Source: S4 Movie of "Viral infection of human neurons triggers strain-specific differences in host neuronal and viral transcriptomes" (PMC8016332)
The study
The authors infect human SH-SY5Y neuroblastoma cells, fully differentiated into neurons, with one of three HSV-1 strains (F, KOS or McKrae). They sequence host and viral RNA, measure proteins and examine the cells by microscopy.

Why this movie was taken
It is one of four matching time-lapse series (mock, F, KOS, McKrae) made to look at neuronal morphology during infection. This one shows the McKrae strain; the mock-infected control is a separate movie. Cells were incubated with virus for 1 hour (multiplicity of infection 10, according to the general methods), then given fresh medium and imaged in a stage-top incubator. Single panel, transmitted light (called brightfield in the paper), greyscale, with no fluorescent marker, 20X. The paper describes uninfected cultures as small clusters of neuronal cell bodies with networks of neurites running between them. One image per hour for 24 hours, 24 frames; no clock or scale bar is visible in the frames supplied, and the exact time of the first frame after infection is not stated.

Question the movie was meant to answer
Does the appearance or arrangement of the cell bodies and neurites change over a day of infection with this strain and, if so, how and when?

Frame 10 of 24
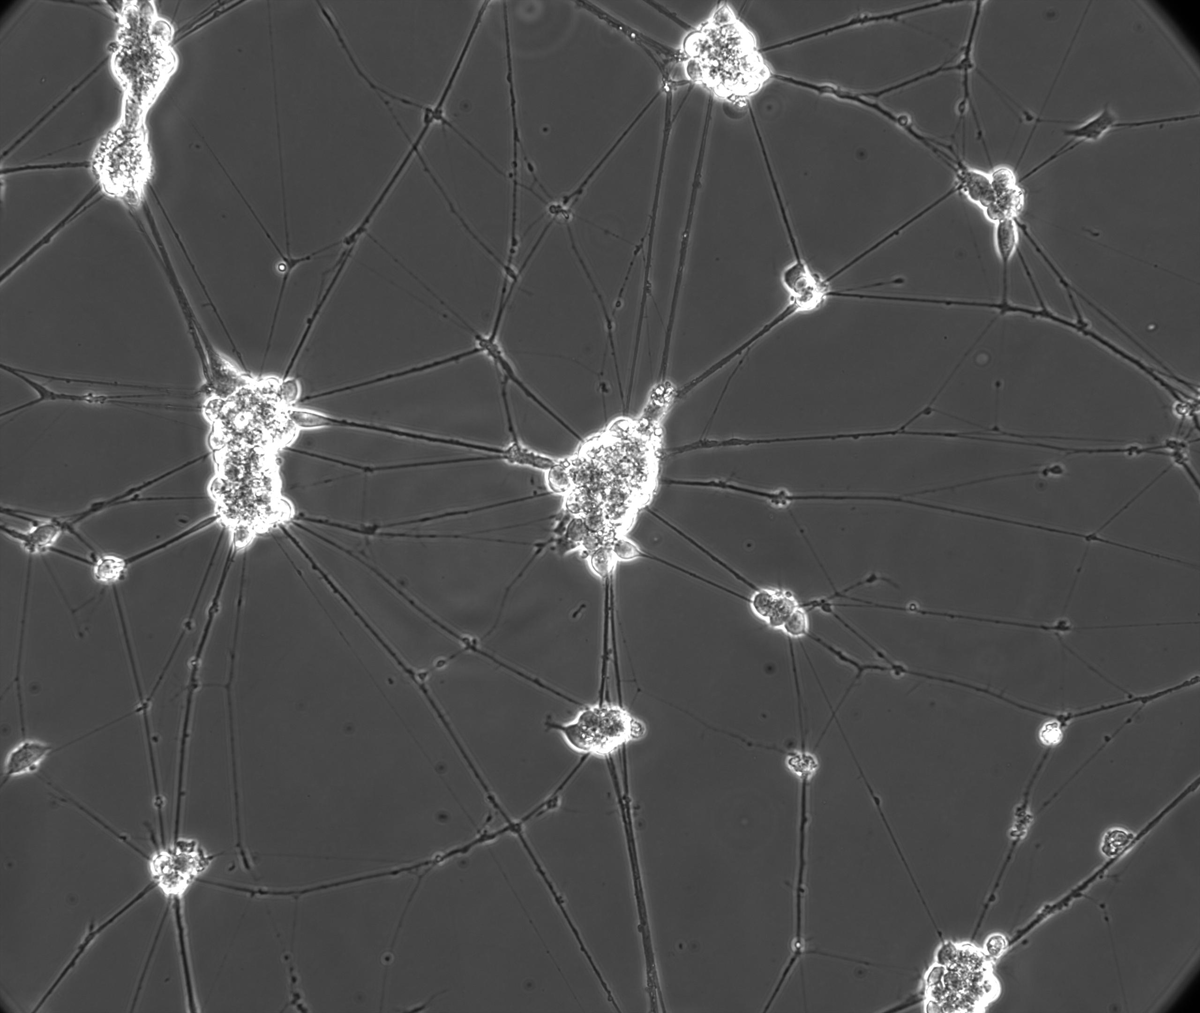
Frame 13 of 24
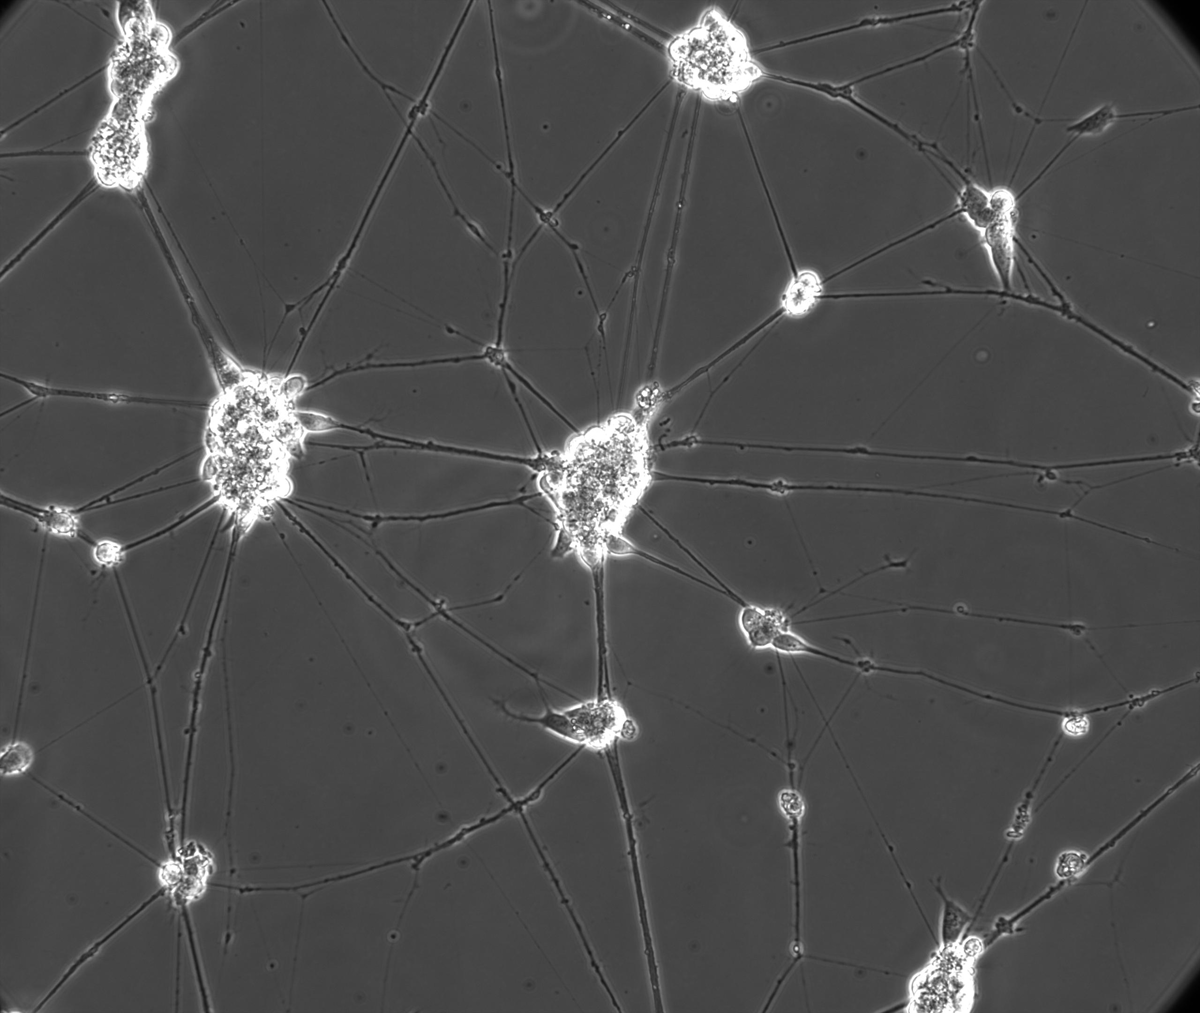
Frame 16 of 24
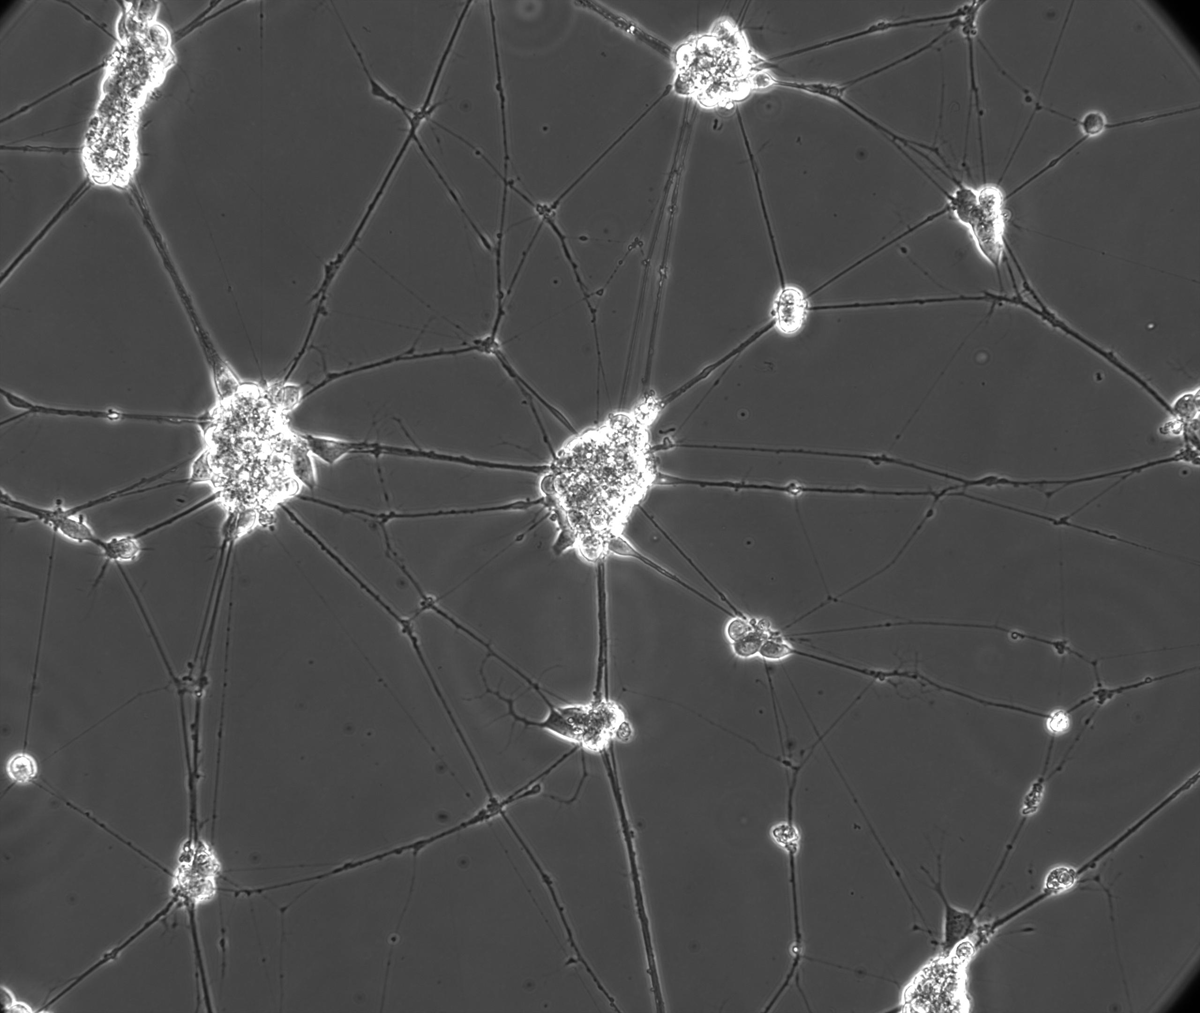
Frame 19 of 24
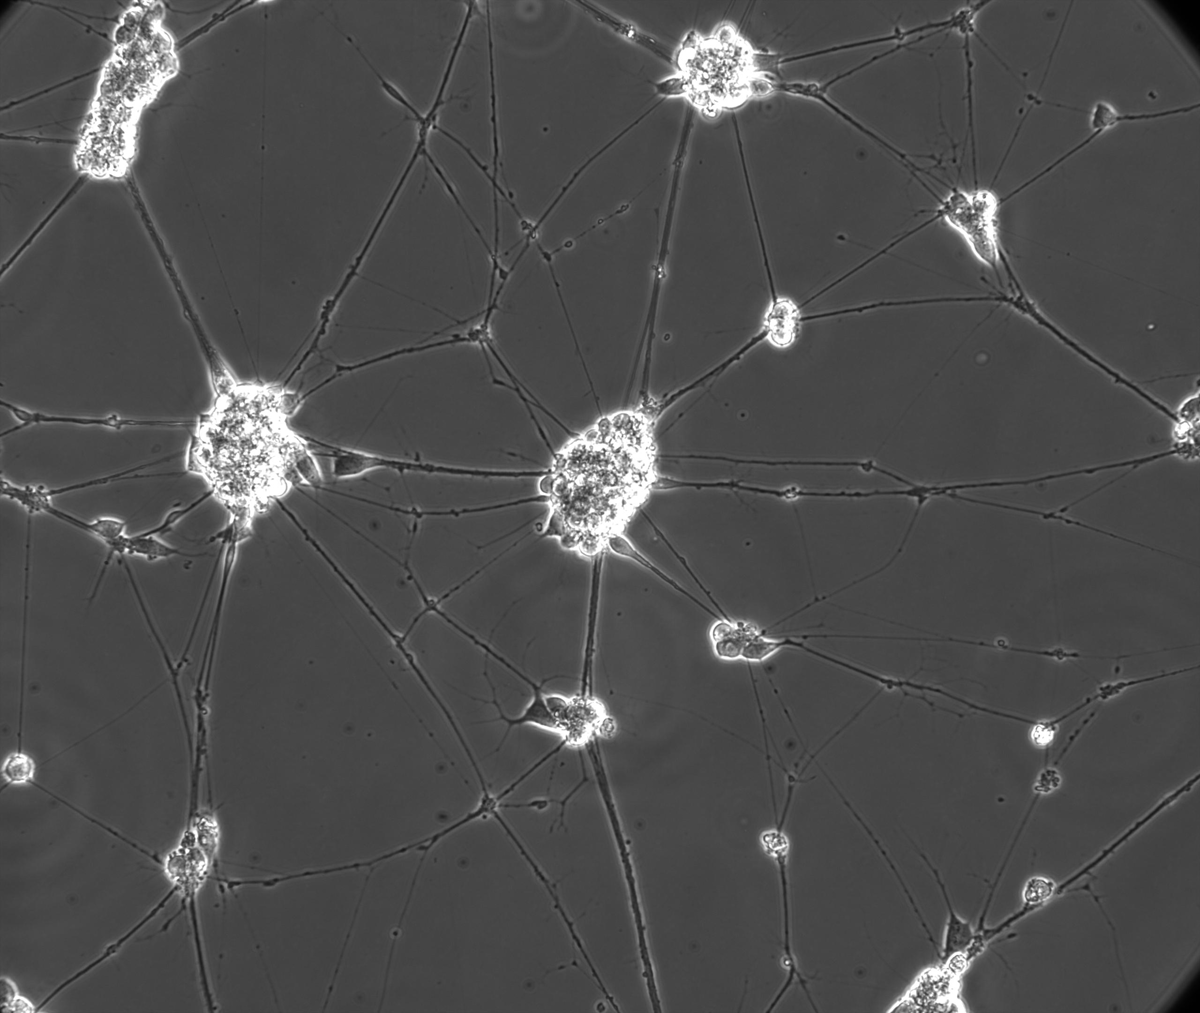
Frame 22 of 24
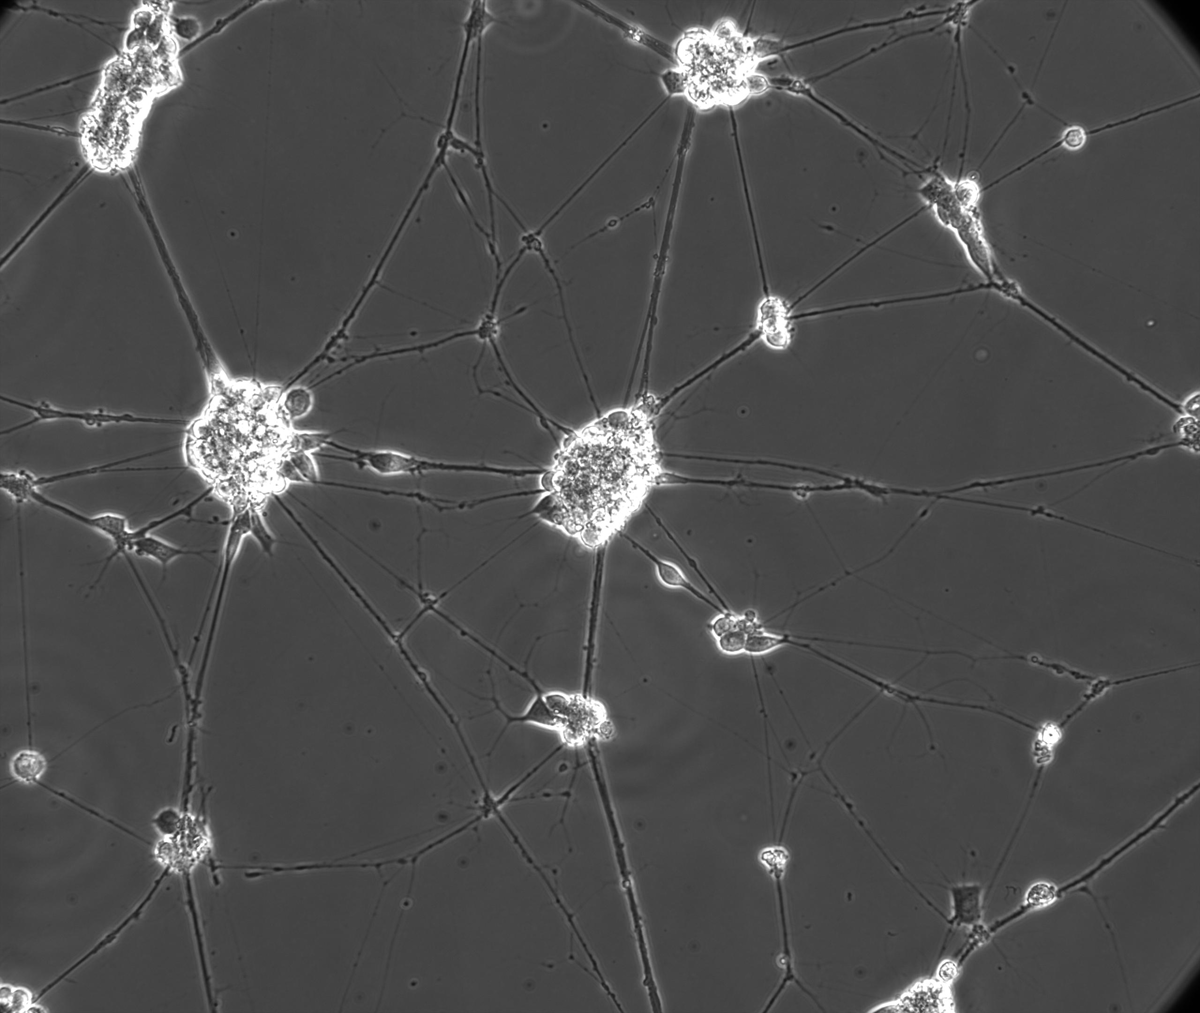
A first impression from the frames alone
Early rounding is followed by re-spreading, mainly in small groups and at cluster margins. Seen: the two somata left of the left cluster are bright spheres around frames 8-12, elongate along their neurite at frames 13-16, and become flat and angular by frames 17-21. The lower-left group also loses its bright, rounded look. The large clusters stay compact, and only their margins flatten. Inference: the response has two phases, an early loss of grip and then partial recovery. Large aggregates may be held compact by cell-cell cohesion while small groups can respread. Progressive cytopathic damage alone would not predict this recovery. Uninfected or non-productively infected cells recovering, or a viral program that reverses adhesion loss, are alternatives.

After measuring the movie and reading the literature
A few balled-up neurons in herpes-infected dishes flatten again
After nerve-like human cells in herpes-treated dishes have balled up, a few flatten again and grow new thin branches, but most small bodies followed stay round and some do the opposite.

The counts limit the claim. Of 13 small bright bodies followed automatically from frame 11 to 24 in the three infected movies, 2 lost their rounded, bright look: 1 of 6 with McKrae, 1 of 4 with KOS, 0 of 3 with F. Others went the opposite way. There is no viral or cell-type marker and one field per strain, so why a cell re-spreads cannot be tested here.

Within that limit, the first reader saw something real. The culture first contracts into compact, bright aggregates joined by taut bundles, as the paper describes. Then the right-hand cell of the pair beside the left cluster, flat at the start and a sphere in frames 9-15, elongates and by frames 20-24 lies flat with several processes. Its bright fraction falls from about 0.40 to 0.08-0.14 while another single body stays at 0.30-0.39. It grows new branched processes, so it is active rather than collapsing. Its partner does likewise by eye; the lower-left group loosens only partly. Whole-image sharpness is steady, though one local region changed a little.

Large clusters are not inert. Flat or spindle cells appear on their edges, and one soma travels along a bundle. With five of six small McKrae bodies unchanged, group size is not what separates responders from non-responders. Nor is there one clean recovery phase: a lone McKrae spindle cell, a KOS group and an F body become rounder late.

KOS repeats the behaviour, including a cell that leaves its group and sprouts. F shows only a few late dark flat cells, some possibly dying. Mock cells do not go through rounding but include motile flat cells.

The paper says all infected neurons round and detach; its 24 h McKrae still contains the flattened cells without comment, and further word searches found no recovery. Fig 7 is at 6 h and cannot help.

I favour stalled or abortive infection, or the adherent S/I-type fraction, at about 55%. The stalled 12-24 h titres of KOS and McKrae followed by a later rise fit cells joining late, but that is inference at another dose. Viral protein in all cell bodies at 14 h speaks against uninfected escapees. A late viral effect on actin or adhesion remains possible at about 20%. The deciding test is an early/late viral reporter with vimentin and neuronal stains in the same cells, and the unposted replicate series.

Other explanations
1) Late viral program on the cytoskeleton or adhesion (US3, pUL7-pUL51) in productively infected cells: about 20%. For: timing, thin protrusions, published activities. Against: 2 of 13 followed bodies, 0 of 3 in F; pUL7-pUL51 is shown to slow rounding, not reverse it.
2) Ordinary shape fluctuation of a few motile cells, unrelated to infection stage: about 12%. For: mock motile cells, both directions of change. Against: the pair cell held a sphere for about 7 frames before spreading.
3) Dying cells going dark and flat: about 8%. For: some late F and KOS cells become featureless discs. Against: new branched processes in the McKrae pair and KOS emigrant.
4) Group size and cohesion (first reader): about 3%. Against: 5 of 6 small McKrae bodies stay bright, while large-cluster margins release spreading cells.
5) Focus or scaling: about 2%.

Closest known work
Nearest opened on this phenomenon: PMC8016332 (source, passages and figures): same movies, rounding and clustering only; left as new is the later same-cell flattening and sprouting of a few cells. PMC5215335 (opened, passages): pUL7-pUL51 stabilises focal adhesions and delays rounding, fixed fibroblasts; no recovery. PMC13431605 (opened, passages): US3 F-actin remodelling with protrusions, N2A/Vero; no re-spreading of rounded cells in passages read. PMC6570482 (opened, passages): abortive versus productive single-cell HSV-1 outcomes; no shape recovery in passages read. PMC8785254 (opened, passages): cites biphasic F-actin in HSV-1 neurons (Xiang 2012, PMC3421760, not opened). PMC9463316 (opened, passages): N/S/I cell types in SH-SY5Y, no virus. PMC10865794 (opening only): HSV-1 gG and neurite outgrowth through vesicles.

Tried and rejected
Dark-flat-cell detector: missed visible cases, discarded. Track of left-hand pair cell: wandered, not used. Census: went against the claim of a general second phase, 2 of 13; one F body merged and one KOS identity is uncertain; bodies near edges excluded. Earlier wording that KOS and McKrae recover more often than F is withdrawn: counts too small. Local sharpness not perfectly steady. Size rule rejected. Soma-mask gain includes junctions; supporting only. Ten searches, limited to open titles and abstracts, returned no report of re-spreading HSV-rounded neurons.

